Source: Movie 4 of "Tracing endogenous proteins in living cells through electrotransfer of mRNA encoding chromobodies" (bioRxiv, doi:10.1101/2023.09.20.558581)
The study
The authors electroporate cultured human cells with in vitro transcribed mRNA encoding chromobodies (nanobodies fused to a fluorescent protein). They adjust the mRNA dose to the abundance of the target and test whether endogenous proteins can be followed in live cells. The targets are lamin A/C, Dnmt1 and actin.

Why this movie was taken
It is one of two live recordings made with the actin chromobody, one in MRC5 and one in U2OS cells. From the order in the figure legend this one should be MRC5 (human lung fibroblast line), but no label in the frames confirms it. Cells received 200 ng of mRNA encoding the actin chromobody tagged with RFP, and live imaging was done twenty-four hours after transfection. Single panel, red channel only: red is the chromobody, which binds endogenous actin; unbound chromobody would also be red. Widefield fluorescence, 37 °C, 5% CO2. The paper allows up to 24 h of recording; the frame interval is not given, and the frames shown have no clock or scale bar.

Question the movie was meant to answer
Where is the actin chromobody signal in living cells, and how do it and the cells change over time?

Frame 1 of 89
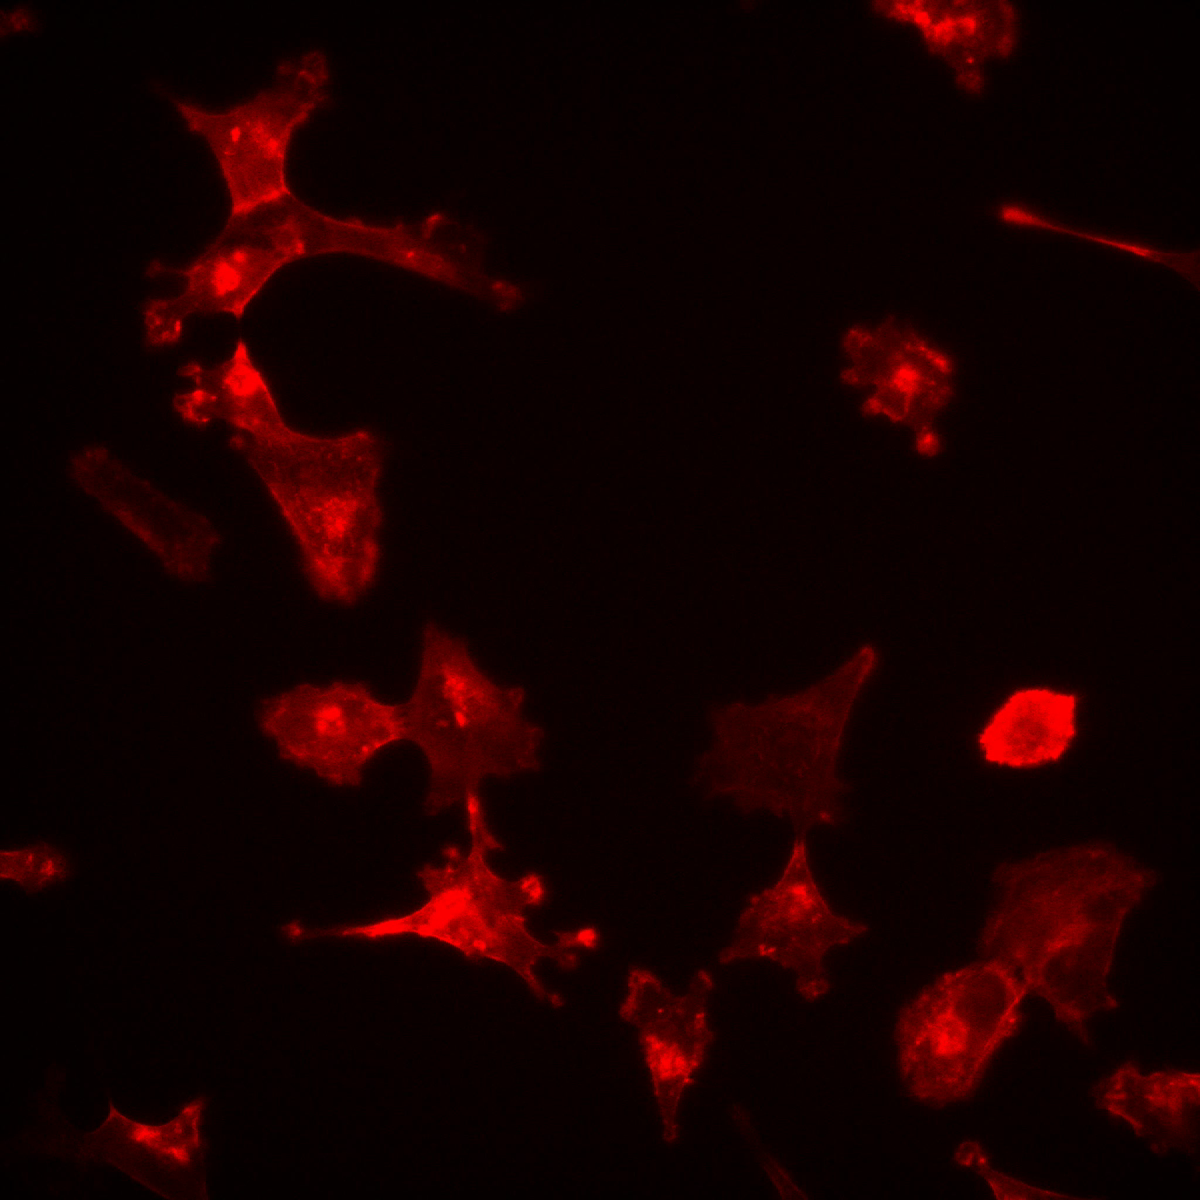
The system is the actin cortex and protrusion machinery of cultured human cells, probably MRC5 lung fibroblasts. Actin monomers polymerise against the membrane to push out lamellipodia and ruffles, while myosin II pulls on bundled filaments to tension the edges and retract the rear. The cells translate electroporated mRNA into an RFP-tagged nanobody that binds their own actin. Because that mRNA is finite, the movie tests whether the probe keeps reporting actin while cells move and the message and protein turn over.

About a day after transfection, the cells are spread, sparsely distributed and mostly polarised. Chromobody is enriched in ruffled or lobed protrusions, along smooth concave edges that look under tension, and at a sharp line where two upper cells meet. Thick stress fibres are not obvious. The cytoplasmic haze probably combines unbound probe with probe on monomers or unresolved filaments. Many cells also have a bright patch in the cell body, which could be vesicle-associated actin, accumulated probe, or simply thicker cytoplasm in widefield. Signal differs greatly between neighbours, probably reflecting unequal mRNA uptake or translation as well as cell thickness. One compact, very bright cell may be rounding up or poorly spread; a single frame cannot tell which.

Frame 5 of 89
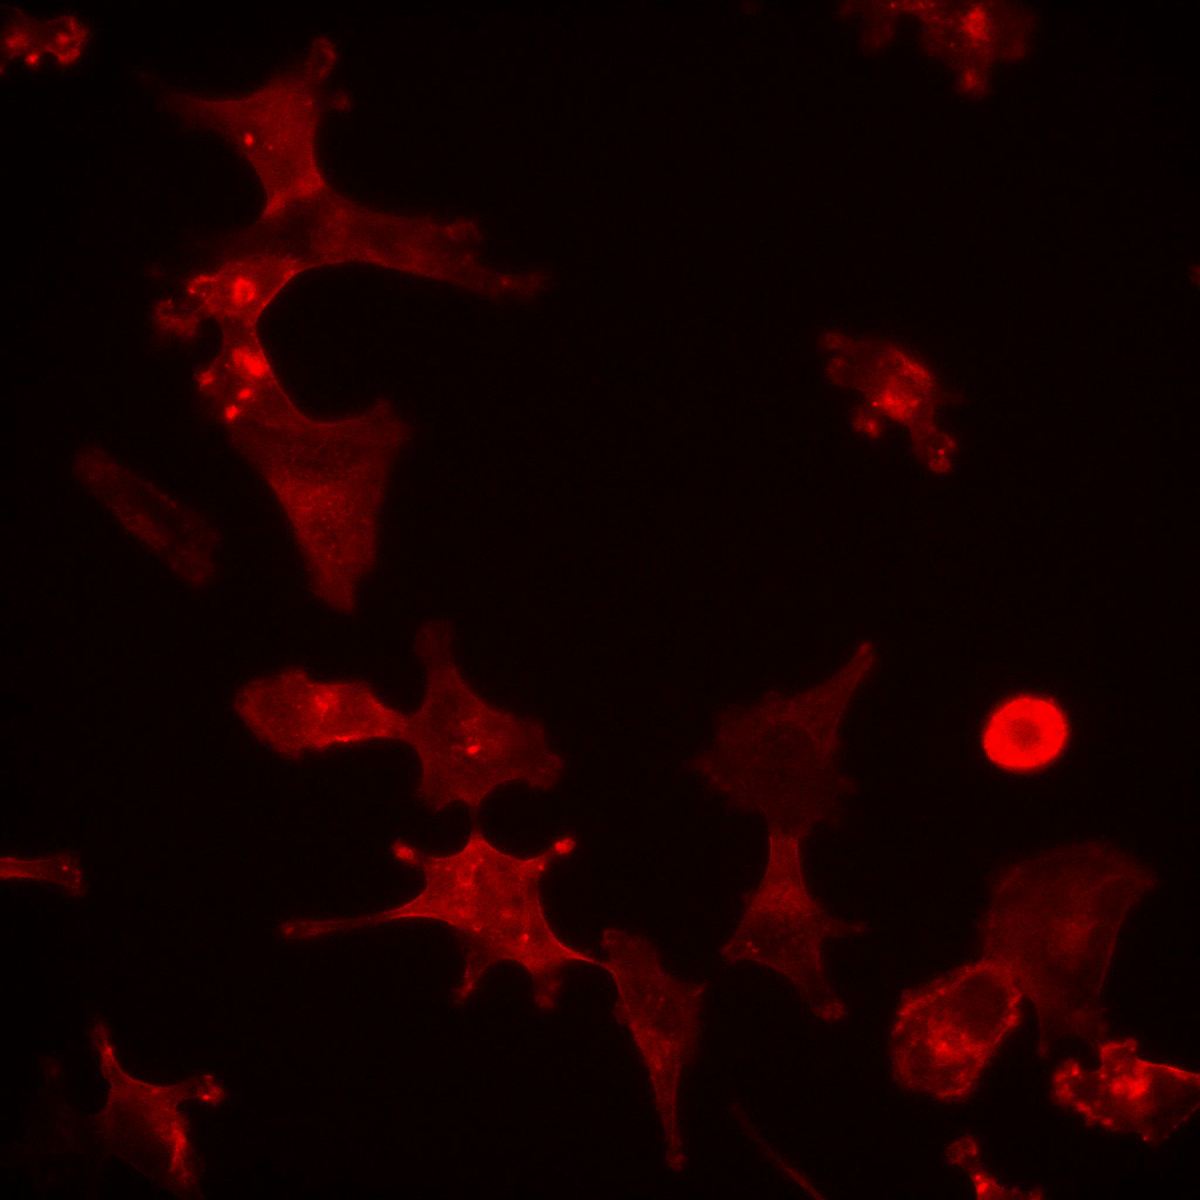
The cells are remodelling actin into mobile protrusions and tensed contacts. The brightest multipolar cell flattens and reaches its lower neighbour. Chromobody marks the thin strand joining them and the smooth concave edges between its arms, where adhesions probably anchor actomyosin cables pulling inward. In the upper left group, two previously separate cells meet, and their edges join into one continuous arc. The isolated cell with lobes all around becomes elongated, which suggests it is polarising.

The compact bright cell settles the earlier question: it loses its angular corners within one frame and stays round, with a dimmer centre. Mitotic rounding by cortical contraction would fit, but so would detachment or stress, and no division is visible yet.

Perinuclear patches fade in several spreading cells, which supports thicker cytoplasm as part of their brightness. Dimming elsewhere could also reflect bleaching, focus or probe loss. Still, edges and protrusion tips stay enriched as they move, so the chromobody appears to follow actin's redistribution.

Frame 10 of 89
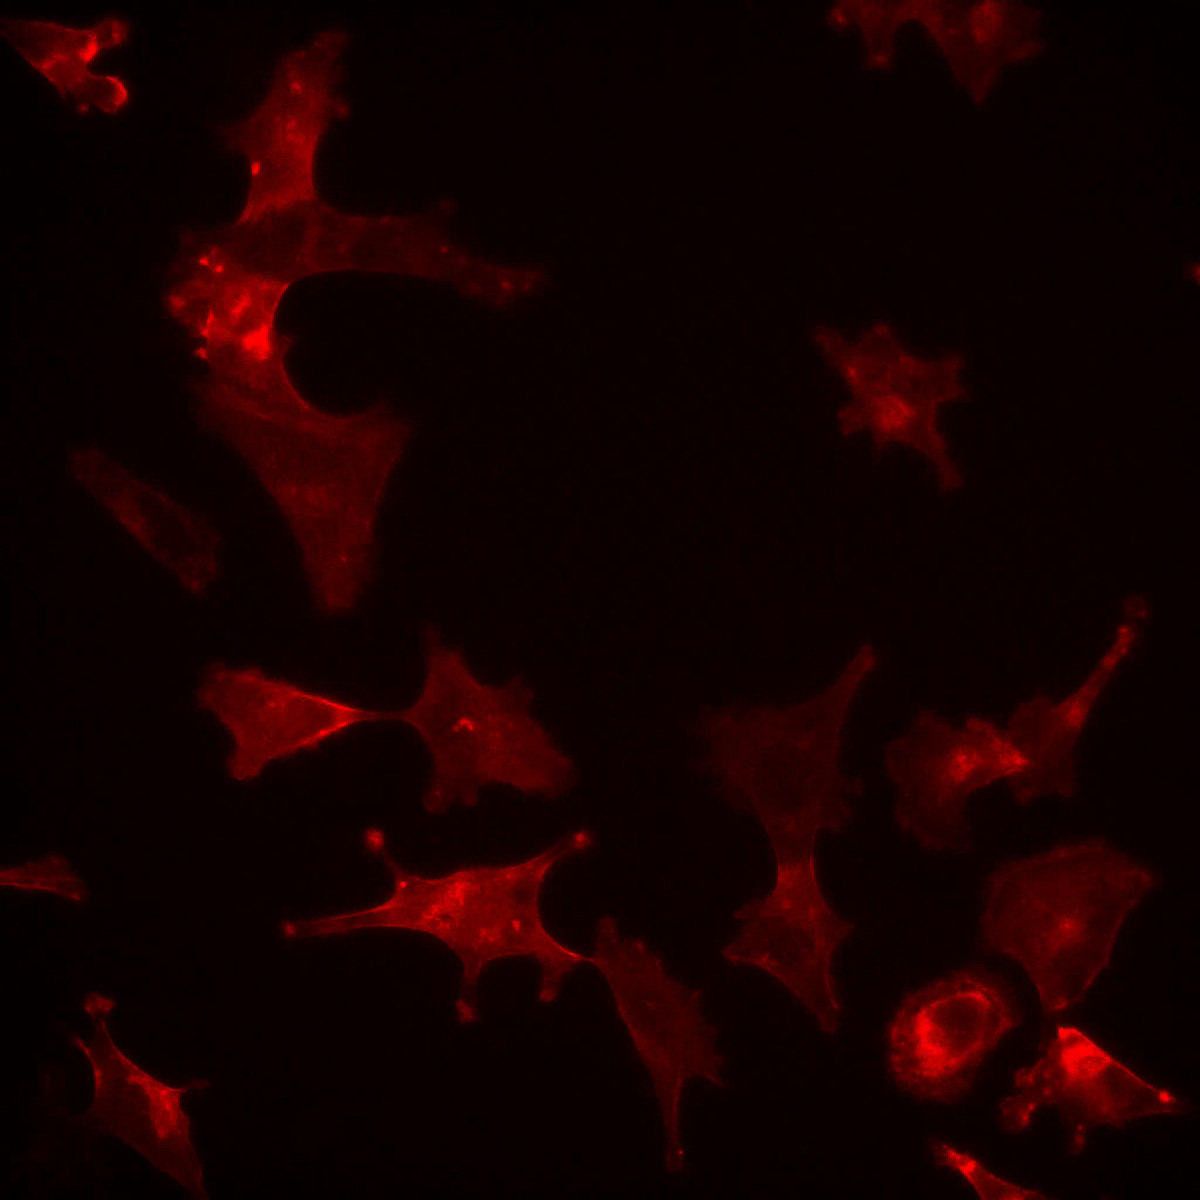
The round cell was in mitosis, and it now completes furrowing and respreads as two daughters. By the next frame it has become two round daughters joined at a narrow waist, a division that an actomyosin ring would drive. That rules out stress or detachment, and the dim centre was probably the chromosome and spindle region excluding probe. Chromobody then concentrates at the junction, probably in remaining ring or bridge-associated actin, while ruffled lamellipodia push out on the sides away from it. One daughter ends broad, the other with a long process; whether abscission has finished is unclear. Their fading as they flatten fits thinning cytoplasm plus sharing of probe, so dimming need not mean actin loss.

Elsewhere, the multipolar cell loses its upper contact, and a neighbouring cell pulls away on a thin tether with actin-rich converging edges, consistent with rear contraction. The oval cell detaches from its large neighbour and gathers actin around its nucleus. The isolated cell becomes star-shaped, weakening my polarisation reading.

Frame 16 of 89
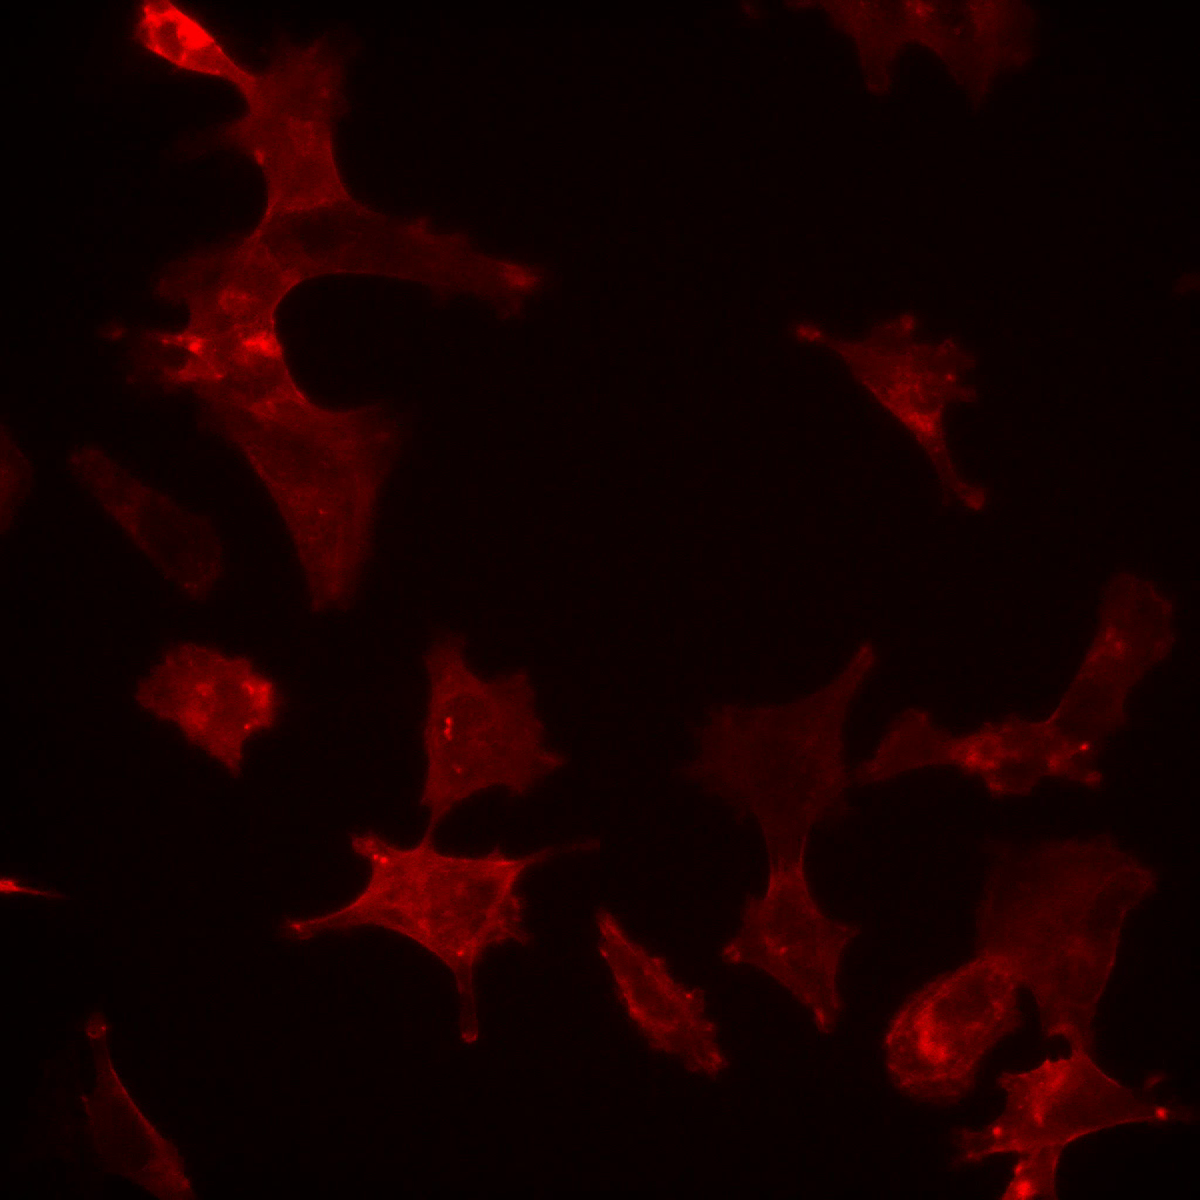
The cells are breaking and remaking contacts, and two releases show how stored tension is resolved. The cell on the thin tether loses its link after a frame of further thinning and recoils into a compact shape. Chromobody concentrates along the side that held the tether, then largely disperses as lamellipodia spread in several directions. When the multipolar cell loses its lower neighbour, it too gains a brief patch on the released side. Collapsed tail membrane and cortex, thickened cytoplasm or new polymerisation could each explain these patches. The released neighbour then pulls in its long tail, probably by myosin contraction.

The multipolar cell meanwhile bridges to the cell above with two processes, of which one survives. The daughter with the long process widens its tip into a thin lamella; its sister reaches toward a dim neighbour. The star-shaped cell now holds a smooth edge opposite its ruffled side, reviving the polarisation reading, though it barely advances. Brightening on recoil and dimming on respreading again favour thickness over probe loss.

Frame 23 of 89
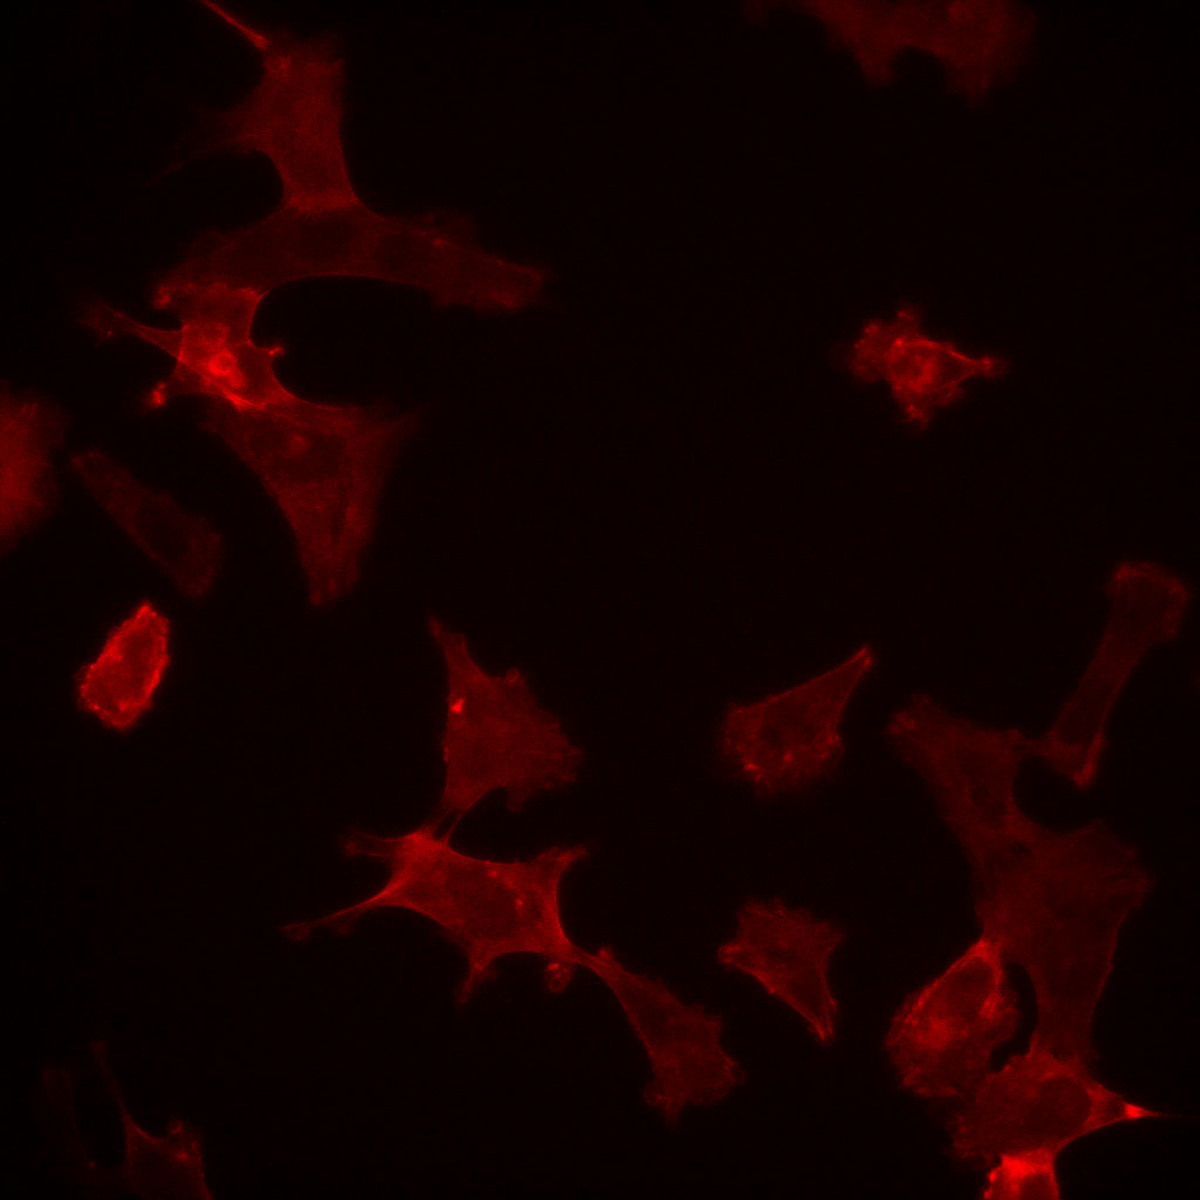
The cells keep trading contacts for contraction and respreading, often abruptly. The dim cell and its lower neighbour thin their bridge until it parts, then both shorten into compact shapes with chromobody-enriched edges, as expected when tension is released. The pair I take as the daughters also draws apart: one flattens against the large cell below, and the other becomes narrow with an actin-rich end, leaving at most a fine link. The multipolar cell keeps its upper bridge and joins the elongated cell below, where a smooth, probably tensed edge forms.

In the upper left cluster, the bright cell narrows and its part of the shared arc becomes notched, so that arc spanned separate, overlapping cells rather than one stable cable. A few fine parallel bundles, probably stress fibres, show where it borders the large triangular cell.

Within the last frame step, the star-shaped cell pulls in its tail. Its smooth side roughens while a smooth, chromobody-rich edge appears on the opposite side, so its polarity switches rather than simply ending. The compact lower-left cell, which earlier recoiled from its tether, contracts into an oval with a bright rim. Early mitotic rounding or simple retraction could explain this.

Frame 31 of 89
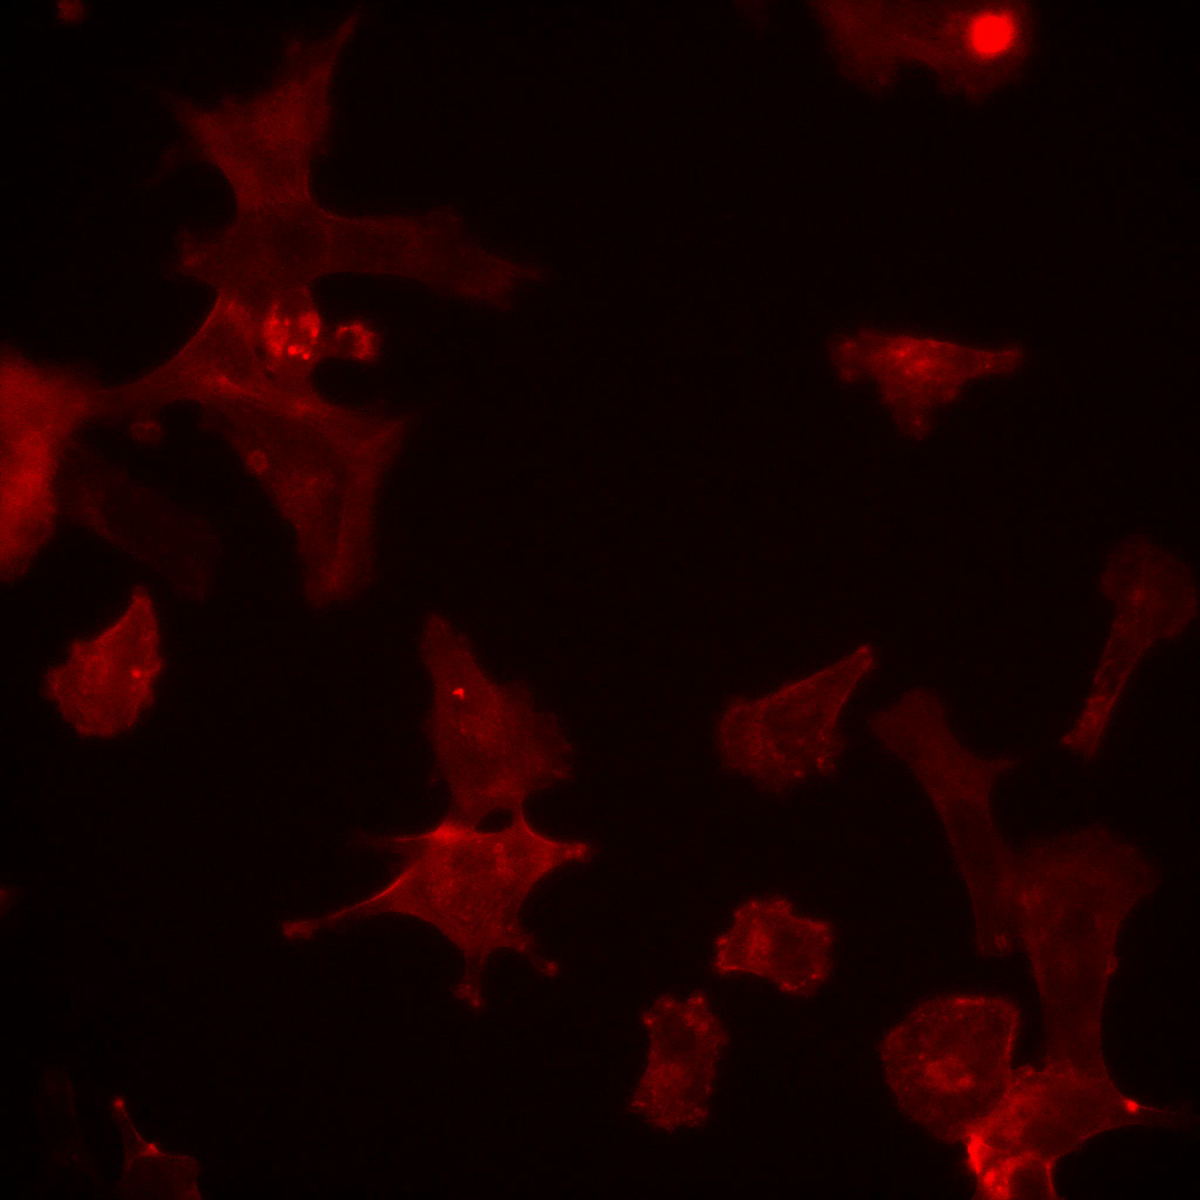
The cells continue to release adhesions and respread, and the compact lower-left cell answers my question: it reopens into a ruffled triangle without dividing, so its bright rim reflected retraction, not mitosis. The multipolar cell loses its lower neighbour again. Chromobody briefly brightens on both sides of the break, then disperses, as collapsed, thickened cortex would as it flattens. By then a second process has reached the upper neighbour, so the two contacts frame a gap with smooth, probably tensed edges, which narrows as the margins spread.

In the upper left cluster, the bright cell flattens and reaches the large cell at its left, while chromobody-rich clumps gather on its other side and one projects beyond its margin. These could be collapsed ruffles, a bleb or fragment, or probe aggregates. At lower right, the presumed daughters lose their fine link, completing their visible separation.

The star-shaped cell keeps its smooth edge on the new side while other sides stay ruffled, so the switched polarity is holding, although the cell barely moves. A very bright round body arrives over the dim upper-right cell, possibly a rounded or detached cell, rather than a local actin rise.

